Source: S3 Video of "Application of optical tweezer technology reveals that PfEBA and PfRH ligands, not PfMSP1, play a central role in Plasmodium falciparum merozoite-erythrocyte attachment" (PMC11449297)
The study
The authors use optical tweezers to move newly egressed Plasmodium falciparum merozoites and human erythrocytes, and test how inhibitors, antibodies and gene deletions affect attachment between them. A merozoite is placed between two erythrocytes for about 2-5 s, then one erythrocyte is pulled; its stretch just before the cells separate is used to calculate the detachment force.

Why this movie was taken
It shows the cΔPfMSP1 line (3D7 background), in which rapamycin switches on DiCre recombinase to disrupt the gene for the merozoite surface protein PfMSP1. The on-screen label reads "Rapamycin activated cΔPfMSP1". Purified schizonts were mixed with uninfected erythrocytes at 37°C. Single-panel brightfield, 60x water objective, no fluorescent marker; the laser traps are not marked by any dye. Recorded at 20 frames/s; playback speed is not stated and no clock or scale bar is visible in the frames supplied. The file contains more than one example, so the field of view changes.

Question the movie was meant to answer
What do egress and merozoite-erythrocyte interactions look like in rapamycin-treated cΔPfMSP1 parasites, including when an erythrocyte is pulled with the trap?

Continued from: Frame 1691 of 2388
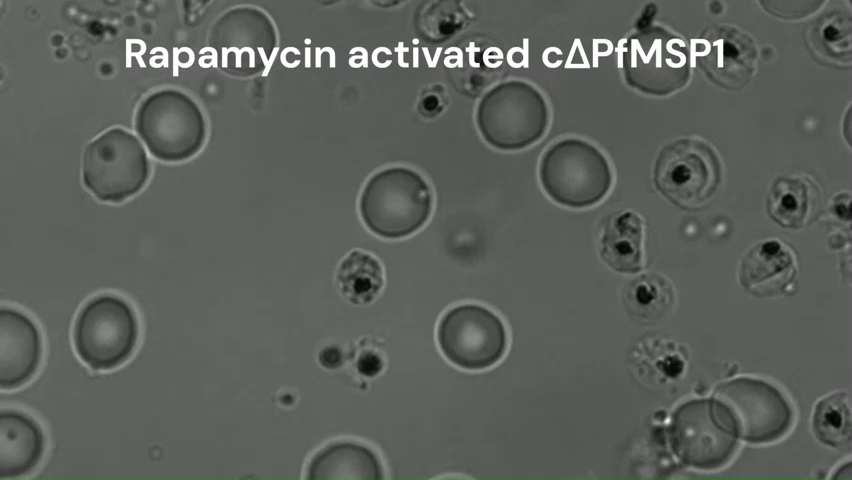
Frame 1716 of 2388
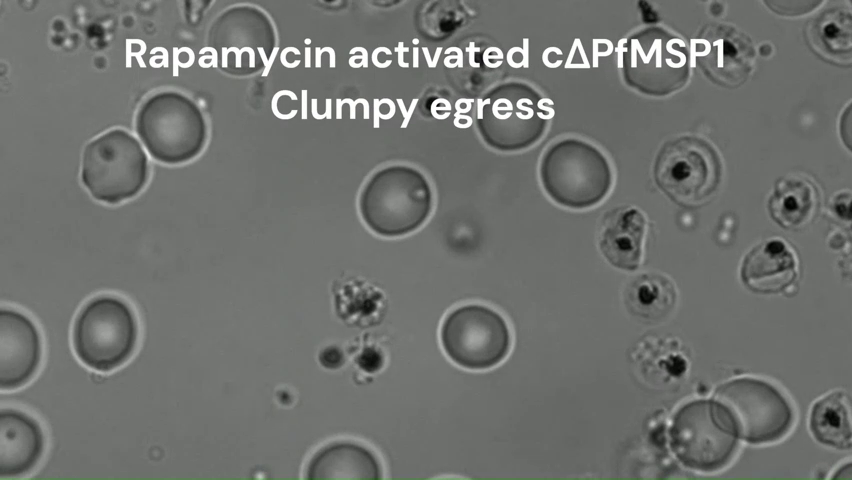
The packed schizont between the erythrocytes has now ruptured, and its merozoites again stay together. Its smooth boundary is intact at frame 1697, broken at frame 1701 and gone by about frame 1705, so opening took at most about 0.4 s at the recording rate. The break first shows on the side away from the nearby erythrocyte, and the haemozoin and merozoites then move that way by roughly 0.4 of the schizont's width, while neighbouring cells hardly move. This looks like contents pushed through a one-sided opening by stored pressure or membrane tension, so force was present but did not scatter the merozoites.

By frame 1716 the merozoites are more distinct and slightly looser around the pigment, with none clearly freed. This second example strengthens the case for residual tethering or mutual stickiness, although less than 1 s has passed and no control is shown.

The small body on the central erythrocyte reaches the rim, then moves back inward, so its earlier pause was not stable positioning. Loose attachment to a rocking cell is possible.

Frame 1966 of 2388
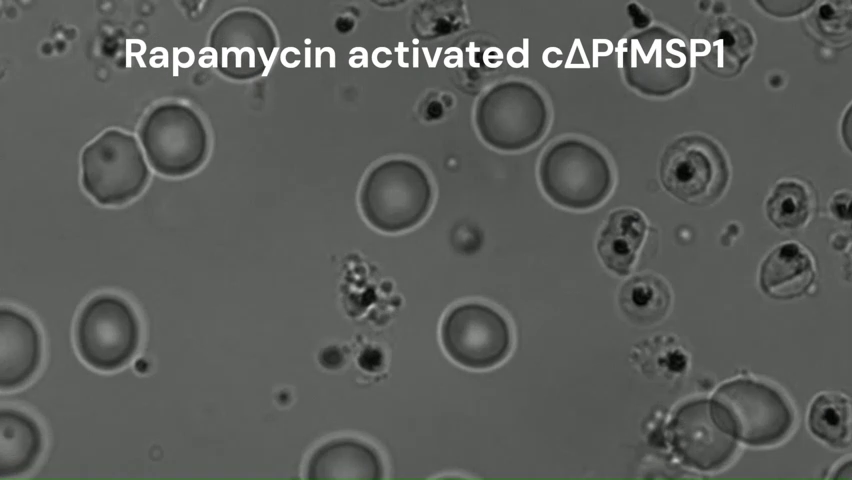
The newly egressed merozoites are working loose from one another but do not scatter. Over about 12.5 s at the recording rate, the compact rosette around the haemozoin becomes an irregular, branched cluster, with rounded merozoites standing out at its edges and still apparently connected to it. This gradual loosening, after a membrane rupture that took under half a second, resembles the first example. Weak contacts or flexible membrane and skeleton remnants probably yield to Brownian motion, but brightfield cannot tell these apart.

The small body over the central erythrocyte reaches the rim by frame 1799, lies outside it by 1883 and is clearly free by 1924, then drifts farther. The erythrocyte shows no pull or tether, so the possible attachment suggested earlier was at most brief; the body may simply have passed over the cell, and it could be a vesicle rather than a merozoite.

On a more distant erythrocyte, two small bodies, probably paired merozoites, move part way round the rim together, at times overlapping into one. They stay at the surface without pulling on it, which suggests loose, rolling contact at most. No entry or trap-driven stretch is visible, so adhesion remains untested here.

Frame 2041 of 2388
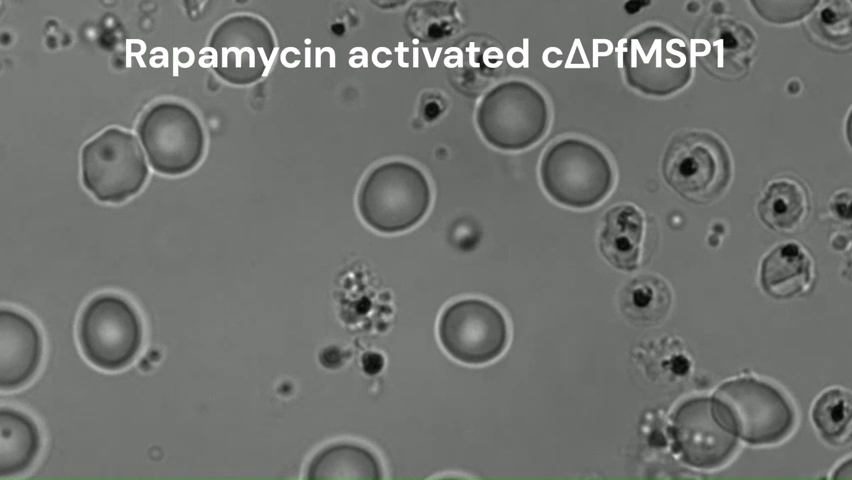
The merozoites remain held together around their haemozoin, and the cluster has stopped spreading. Over roughly 4 s at the recording rate, its branched outline draws in to a slightly more compact oval, with individual merozoites still distinct and none clearly leaving. The loosening seen up to frame 1966 was therefore partly reversible rearrangement rather than steady dispersal. That fits flexible tethers or sticky surfaces, which let merozoites jostle by Brownian motion without freeing them, though tilting of the cluster could also make it look more compact.

Beside an erythrocyte well away from the cluster, the two small bodies that overlapped at frame 1966 are side by side again by about frame 1981, and they stay paired near its rim. They tumble as a unit, so they are probably two merozoites stuck to each other. The erythrocyte shows no indentation, so loose contact remains as likely as attachment.

The neighbouring schizonts stay unruptured, and no erythrocyte is being stretched, so adhesion is still untested in this example.

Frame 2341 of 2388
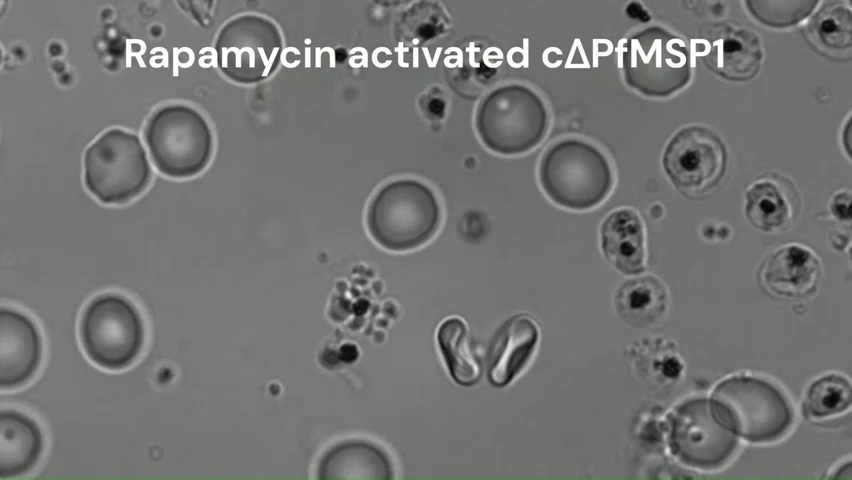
A merozoite has been drawn out of the cluster and set between two erythrocytes, so adhesion is about to be tested in this second example. At frames 2069–2081 it moves out from the cluster's edge, joined to it by a thin curved strand, and by frame 2085 it is free and travelling past the nearby erythrocyte, probably carried by the trap. The strand looks like a flexible remnant of membrane or skeleton, so it supports physical tethering, and separation here needed a pull or at least coincided with one. By frame 2125 the nearby erythrocyte is drawn onto the merozoite and dents at the contact, and by 2137 it has turned edge-on with the merozoite on its side.

The merozoite stays there for several seconds as the cell tips and folds, which suggests attachment, though a trap could be helping. A second erythrocyte arrives edge-on by frame 2241 and closes into a V by frame 2291, with the merozoite in the gap. Neither cell is stretched, and no entry is visible.

The other merozoites still surround their haemozoin about 32 s after rupture. They now stand out as separate beads, so they are individually formed but not released. The paired bodies beside the distant erythrocyte have drifted off its rim without pulling on it, favouring loose contact over attachment.

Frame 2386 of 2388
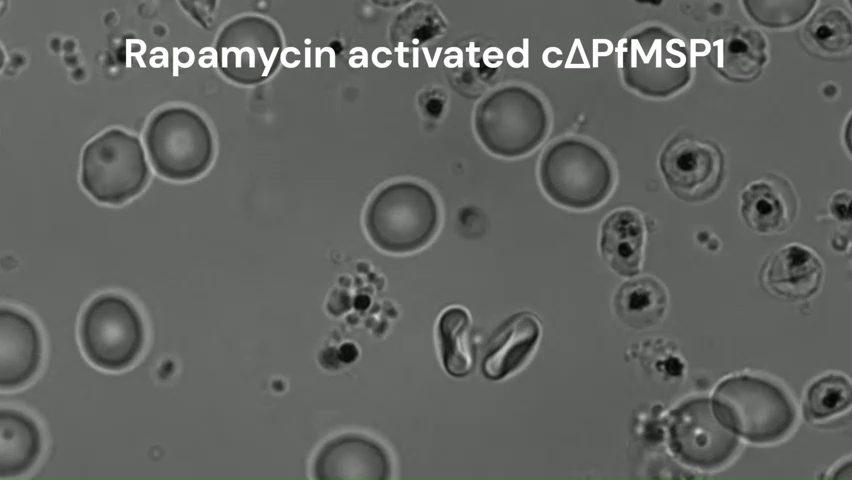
The merozoite stays lodged between the two erythrocytes, visible as a small refractile body in the gap, and its adhesion is still untested as the movie reaches its last frames. Over about 2 s at the recording rate, the pair turns slightly in the same direction while keeping its V arrangement: the first cell becomes more upright and the second leans over further. Coupling through a merozoite bound to both membranes could produce this, but so could small trap movements. Both erythrocytes keep broad dumbbell profiles rather than the narrow spindles seen under load in the first example, so no clear pull has begun. No entry is visible.

The sibling merozoites remain around their haemozoin about 34 s after rupture, while a small body beside them drifts and changes focus without clearly leaving the cluster. Poor dispersal therefore recurs in both examples, and a firm but breakable bond is shown only in the first. Without a control, neither can be assigned to PfMSP1 loss from this movie.

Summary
Plasmodium merozoites must leave the schizont, disperse and bind erythrocytes within minutes. Times assume playback at 20 frames/s. In the first example, a schizont opens at about 8.5 s, but its merozoites stay around the haemozoin until 41 s, when the clump is knocked out of focus, probably as the trap reaches it. One merozoite separates by 25 s, is carried to an erythrocyte, probably by the trap, by 34 s, and later bridges two cells. A second is carried from the clump to another erythrocyte by 45 s. During a pull from about 52 s, the bridge outlasts the first erythrocyte's own anchorage, probably to the coverslip, which gives way at 54.5 s. From 72 to 76 s the bridge draws both erythrocytes into spindles, showing that its small contacts pass force into the spectrin-supported membranes. One contact fails at about 76 s, and both cells recoil without a visible tether.

After a cut at 81 s, a second schizont ruptures within 0.4 s, at about 85 s. Its merozoites loosen but remain clustered 34 s later. One is drawn out on a thin strand at about 104 s, probably by the trap, and lies between two erythrocytes by 115 s, but the movie ends before any clear pull. No invasion is seen.

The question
The movie answers partly. Egress looks quick in membrane opening but poor in dispersal: merozoites stay clustered around haemozoin in both examples (frames 173–829 and 1705–2386). In the paper's wild-type NF54 example, the merozoite group's radius grows about 1.4-fold within 0.8 s of release and 1.7-fold in about 4 s; the first clump here does not grow measurably in 6 s. Merozoites can still bind erythrocytes. One bridge stretches two cells and outlasts the first cell's anchorage (1044–1093), then stretches them again (1439–1525) before breaking between frames 1525 and 1529. The cells stay apart afterwards (1529–1621). The second bridge (2291–2386) is not tested.

Adhesion therefore persists after treatment, but the movie gives no detachment force and only one detachment. NF54 is a different line and only one egress was compared. Without an untreated cΔPfMSP1 control, or proof that PfMSP1 is absent from these merozoites, it cannot show whether the loss weakens attachment or causes clustering.

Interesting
1. Rupture and dispersal are separable. Both schizonts open in under half a second, yet their merozoites stay clustered. A merozoite drawn from the second cluster trails a thin strand (frames 2077–2081), which favours flexible remnants over surface stickiness alone. I am confident of the pattern but not of what the strand is. Labelling spectrin, vacuole membrane and merozoite surfaces during egress, with untreated controls, would help.

2. The bridge breaks at the second erythrocyte, while the merozoite stays on the cell it met first. Its apical end and side might bind unequally, or contact age might matter. The break is clear; the explanation is a guess. Repeated pulls with a fluorescent apical marker and controlled contact times would test it.

3. A second merozoite, taken from the clump, stays on another erythrocyte's rim for about 36 s (frames 905–1621) without entry. The erythrocyte is pulled to a point and its rim distorts during the first 2 s, perhaps by the trap, and then recovers. This could be non-productive attachment, an aged merozoite or trap-related damage. Confidence in the cause is low. Following untrapped merozoites with calcium and invasion reporters, in treated and untreated parasites, would test it.

